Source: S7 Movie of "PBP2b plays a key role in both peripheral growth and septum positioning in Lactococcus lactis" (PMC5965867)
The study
The authors use fluorescent fusions, mutants and β-lactam antibiotics to examine what PBP2b does in cell elongation and division of this ovoid bacterium, and how its position relates to the division protein FtsZ.

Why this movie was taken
L. lactis NZ3900 carrying plasmid pGIBLD031 (nisin-inducible FtsZ-Venus) was grown with a low dose of methicillin (1 µg/ml), which makes the cells form filaments. The filaments were then placed on agar pads without methicillin and filmed. This is the phase-contrast channel only, an additional example: cells are dark with a bright halo on grey, and the Venus signal is not shown here. Single panel. No clock or scale bar is visible in the frames seen; the frame interval for this movie is not stated clearly, and many of the file's 240 frames are repeats (about 71 distinct).

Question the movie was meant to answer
What happens to the shape, length and number of the filaments once methicillin is removed, and where along them do any changes occur?

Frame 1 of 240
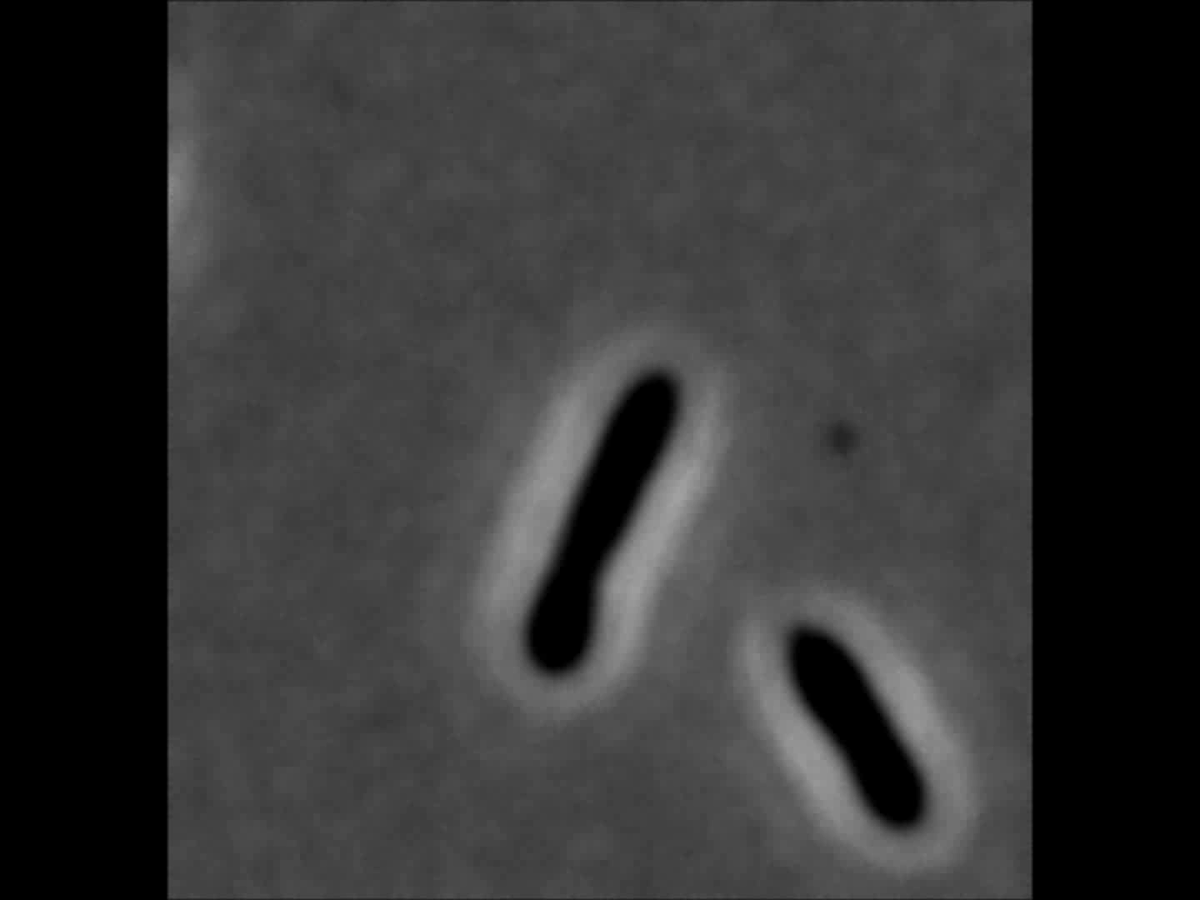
Lactococcus lactis is normally an ovoid coccus that builds its wall near mid-cell. An FtsZ ring there organises two kinds of peptidoglycan synthesis: peripheral insertion, which lengthens the cell slightly and involves PBP2b, and septal synthesis, generally assigned to PBP2x, which closes the cross-wall before the daughters separate. Methicillin acylates the transpeptidase site of PBPs. In the related pneumococcus a low dose mainly inhibits PBP2x and leaves FtsZ treadmilling intact [PMC6386697]; here too it probably blocks the septal enzyme more than the peripheral one, so side wall keeps being added while division stalls. Removing the drug asks whether the filaments can divide again, and whether they do so at one mid-cell site or at several sites along their length.

The two cells here are still in that elongated state: the longer is about five times as long as it is wide, the shorter nearly four, instead of ovoid. Both are uniformly phase-dark, so they have kept their dense cytoplasm and show no sign of lysis. Neither has a deep constriction. The longer filament narrows off-centre, before one swollen end, and the shorter has a faint waist. The paired fluorescence recording of the same cells (Movie S8) shows about five FtsZ-Venus bands along the longer filament, one of them at that narrowing, so it is probably a stalled division site. The shorter filament has no detectable Venus, so its waist could be a stalled site or simply uneven wall growth.

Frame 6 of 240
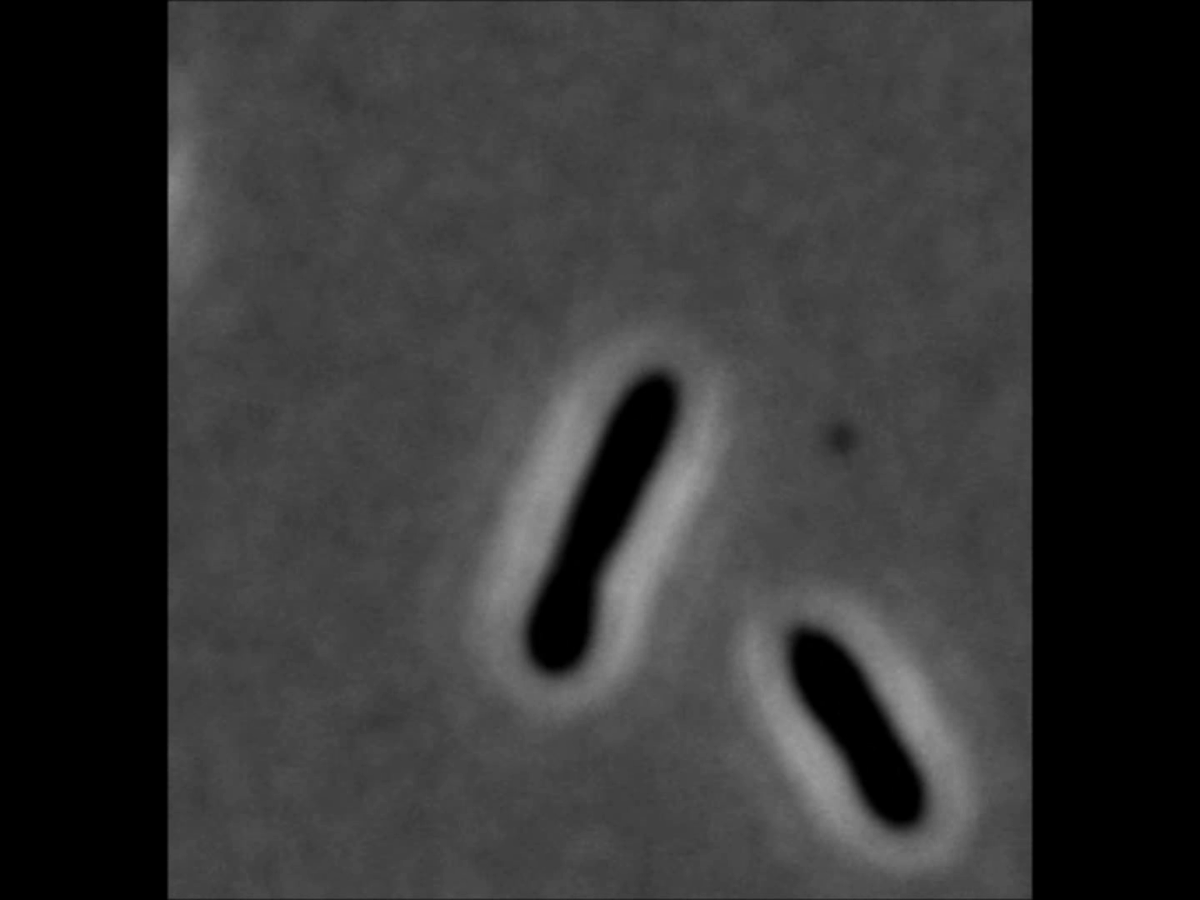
The system has not changed: both filaments keep the same length, outline and dense cytoplasm, and the off-centre narrowing of the longer cell and the faint waist of the shorter are no deeper. These frames hold a single exposure, so no biological time has passed and the stillness cannot be read as a lag in recovery. It says nothing about how soon septal synthesis resumes, which may depend on how fast newly made enzyme replaces acylated PBPs. The state does give a baseline, against which any later lengthening or deepening at the two narrowings can be judged.

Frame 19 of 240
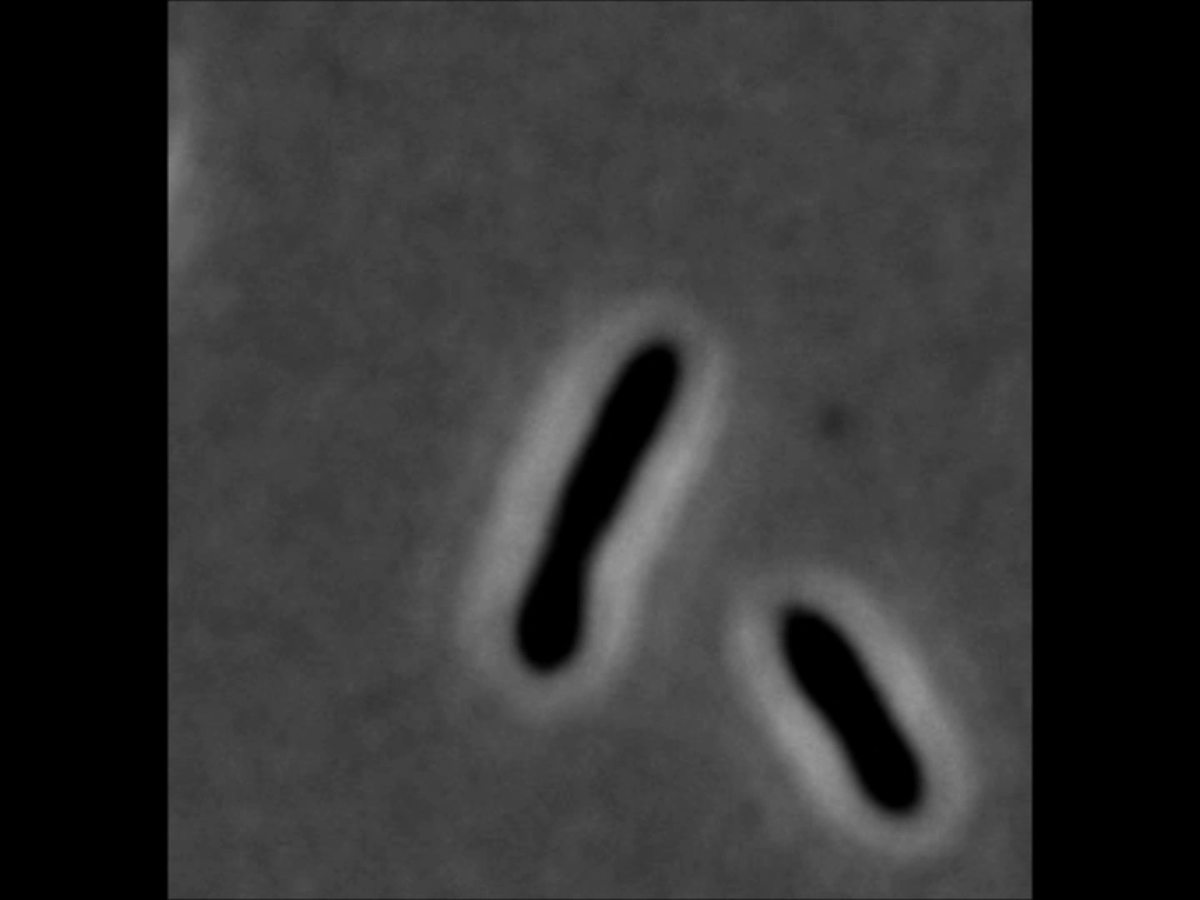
The longer filament has resumed, or never stopped, adding side wall: it is about a tenth longer at essentially unchanged width, so new peptidoglycan is going into its length rather than its girth. The shorter cell has gained only a few percent, too little to call growth. Focus shifted slightly as well, but that would not lengthen one cell so much more than its neighbour.

Division has not visibly restarted. The narrowing before the swollen end of the longer filament is no clearly deeper, and the shorter cell's waist is still shallow. Elongation ahead of constriction would fit peripheral synthesis, probably involving PBP2b, staying active while the septal enzyme is still partly acylated. Phase contrast cannot show where the new wall was inserted.

The cells hold still and then change in one step late in the interval, so the earlier stillness probably reflects repeated frames rather than a recovery lag.

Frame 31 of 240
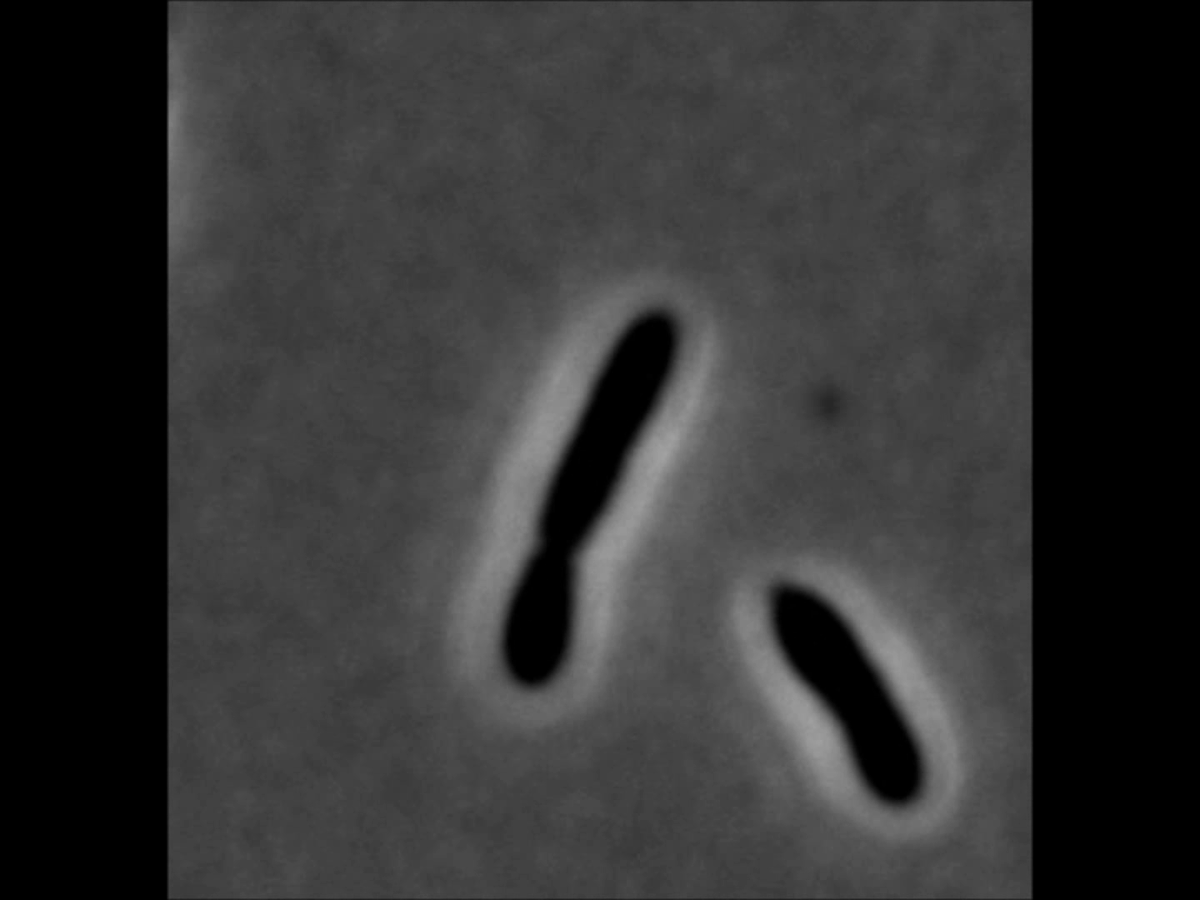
The longer filament has started to divide at the narrowing that was already there. The shallow taper before its swollen end is now a sharp notch on both sides, leaving a neck little more than half the cell's width. That confirms it as a stalled division site. In the paired fluorescence recording this narrowing carried an FtsZ-Venus band at the start, and the band has faded from the neck now that it is constricting, while other bands remain in both segments. Septal synthesis, probably by PBP2x, therefore seems to continue after most FtsZ-Venus has left; in the pneumococcus too, PBP2x stays at the septum after most FtsZ has moved on [PMC6386697]. The site lies about a third of the way along, so the products would be unequal; the longer part shows no second clear notch. The neck is still dark, so separation is not complete, and phase contrast cannot show whether a cross-wall has closed inside it.

Side-wall growth continues alongside constriction: this filament is again a little over a tenth longer at similar width, with both segments lengthening. The shorter cell has now gained several percent more, so it is growing too, but its waist remains shallow. The two cells are therefore recovering out of step.

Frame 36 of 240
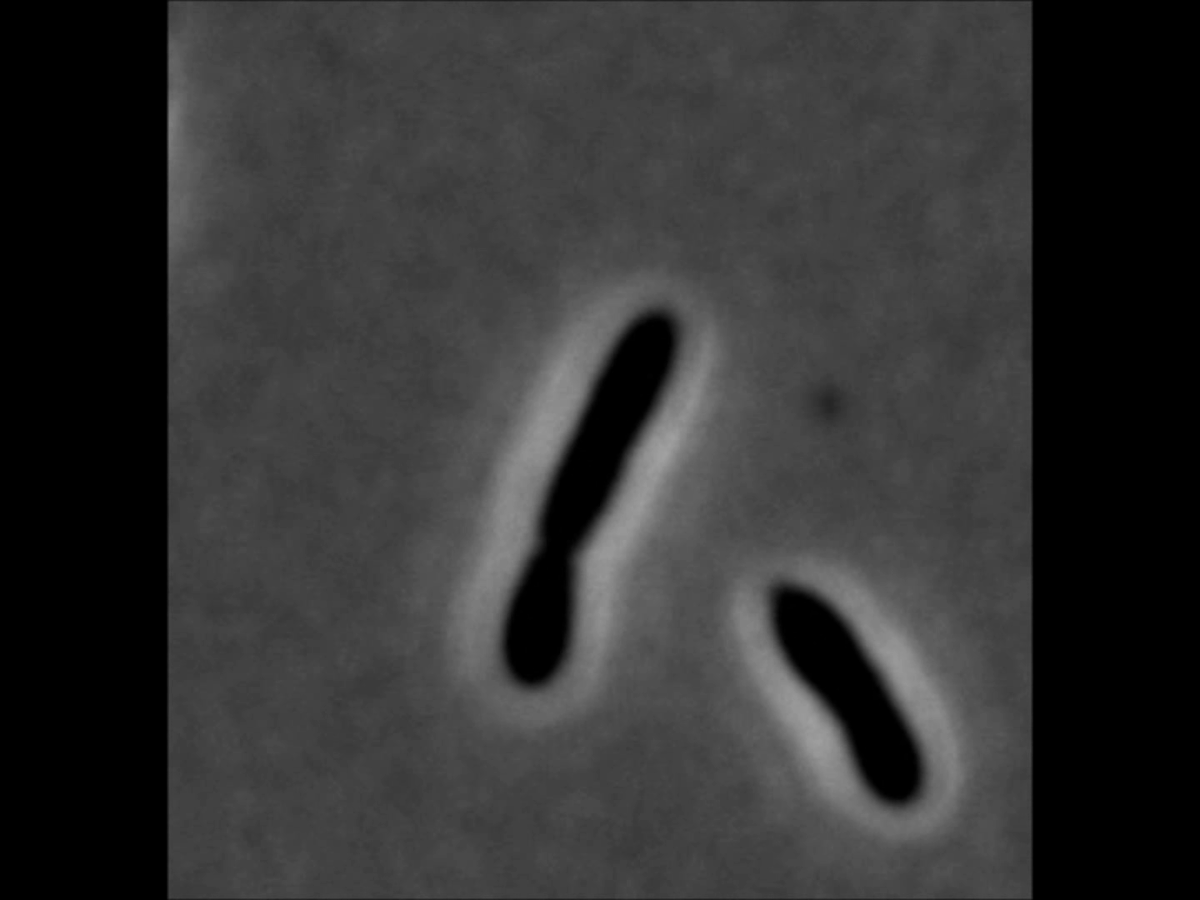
The longer filament remains part-way through its first division: the neck before its swollen end is no narrower and still dark, and neither segment has lengthened. The shorter cell is also unchanged, with its shallow waist and the same length. Both keep a dense cytoplasm, so the half-closed neck is holding without any sign of lysis.

This stillness says little about the rate of septal synthesis. Growth and constriction were both under way up to the previous note, and it is unlikely that they stopped together in two cells recovering out of step; these frames are more probably repeats of one exposure, covering little or no real time. They therefore give no evidence of a pause in constriction, and whether the neck closes next, or a second site appears in the longer segment, remains open.

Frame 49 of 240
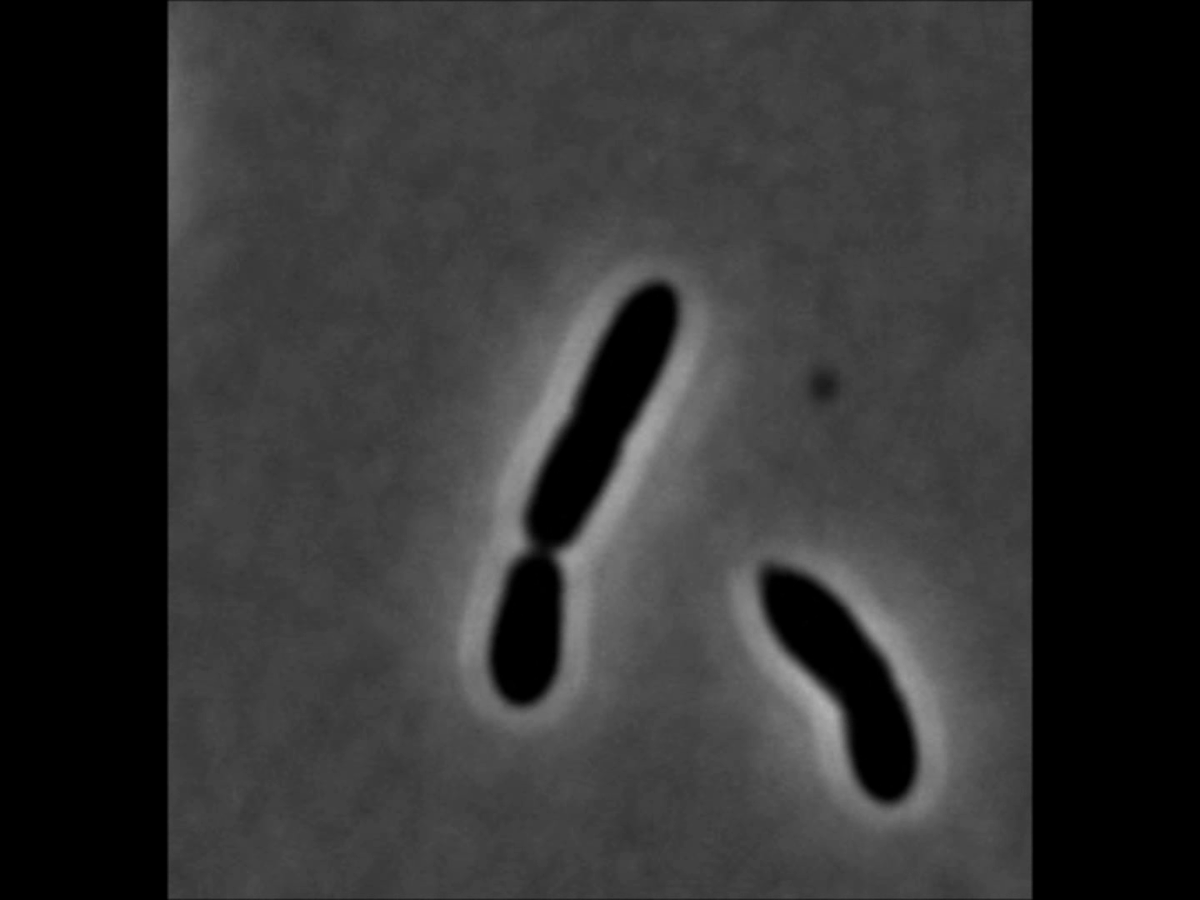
The longer filament has nearly finished its first division. The dark neck has shrunk to a thin, paler link between two newly rounded poles, so septal synthesis has probably closed or almost closed the cross-wall, and hydrolases may now be splitting it. Sharper focus may exaggerate the narrowing, but not the new pole shape. The daughters are still attached end to end and unequal, about two to one in length.

The longer daughter now shows a shallow notch on both sides near its own middle, a likely second division site. If it deepens, the filament is dividing at several sites in succession, each starting before the previous pair has parted. Both segments also lengthened by about a tenth, so side-wall growth continues through septation.

The shorter cell is several percent longer and now bends at its waist, with a deeper indentation on the inner side. Constriction may be starting there unevenly, or wall may be inserted faster on the outer side.

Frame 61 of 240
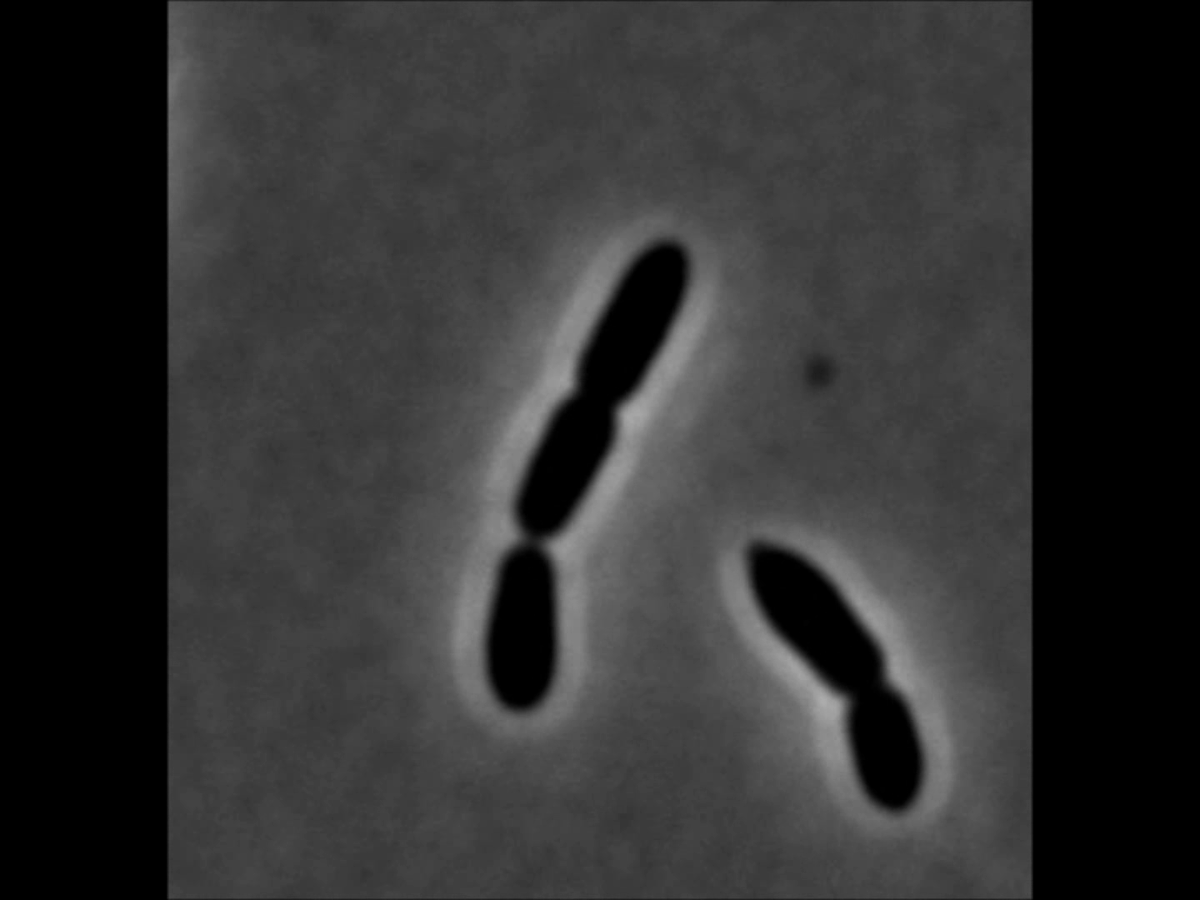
Both cells are now dividing, and the longer filament is doing so at two sites. The shallow marks near the middle of its longer daughter have become a clear notch on both sides, leaving a dark neck roughly two-thirds of the cell's width. The second division is thus under way while the first pair is still joined by its thin link. In the paired fluorescence recording this second site also carried an FtsZ-Venus band before it pinched, and the band has shrunk to a small spot there. This supports successive septation at sites already marked by FtsZ, with septal enzyme, probably PBP2x, regaining activity at more than one of them. The first link's persistence suggests that wall-splitting hydrolases lag behind septation.

The shorter cell's one-sided bend now has a sharp indentation on both sides, with a neck little over half the cell's width. That favours an unevenly started constriction over bending by faster outer-wall insertion. Its site is off-centre, about three to two. This cell has no detectable FtsZ-Venus yet divides too, so recovery does not depend on visible levels of the fusion.

Both filaments lengthened by roughly 11–14% at similar width, so elongation, probably involving PBP2b, continues alongside division. The segment cut off first has lengthened too but shows no clear notch.

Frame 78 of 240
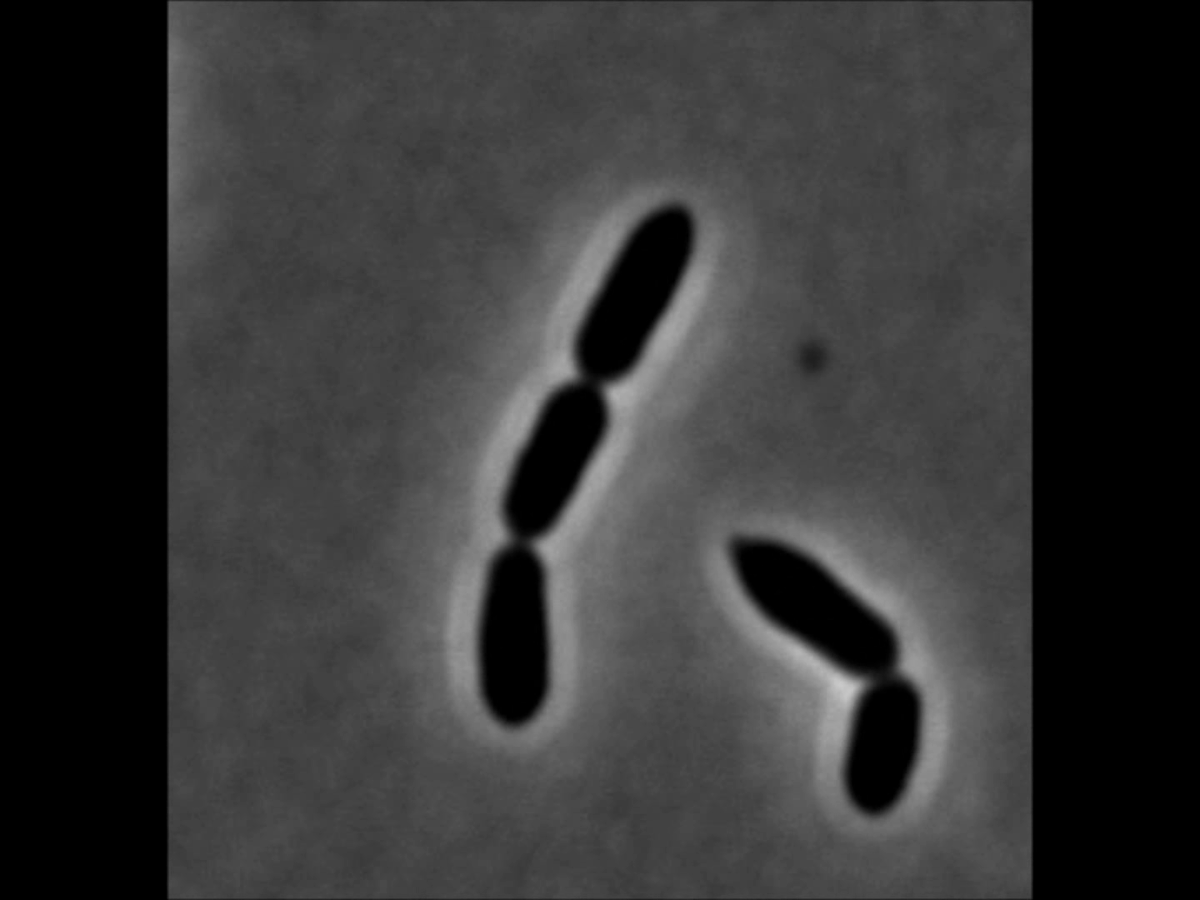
Both divisions that were part-way through are now closed or nearly so, leaving five compartments where there were two filaments: three in the longer chain, two in the shorter. The broad dark necks have shrunk to thin links between rounded new poles, so septal synthesis, probably by PBP2x, has sealed or almost sealed each cross-wall. No chain has come apart, even at the first site, which again suggests that wall-splitting hydrolases lag behind septation.

The shorter pair has also folded further, its bend more than doubling to about 60°. The narrowed junction is probably acting as a hinge, with uneven wall splitting or growth friction against the agar turning the daughters.

All segments lengthened, by about 6–9%, at similar width, so elongation continues. They are still about two to three times as long as wide, not yet ovoid, and none has a clear new notch. The middle cell of the chain is slightly shorter than the end cell that was cut off first.

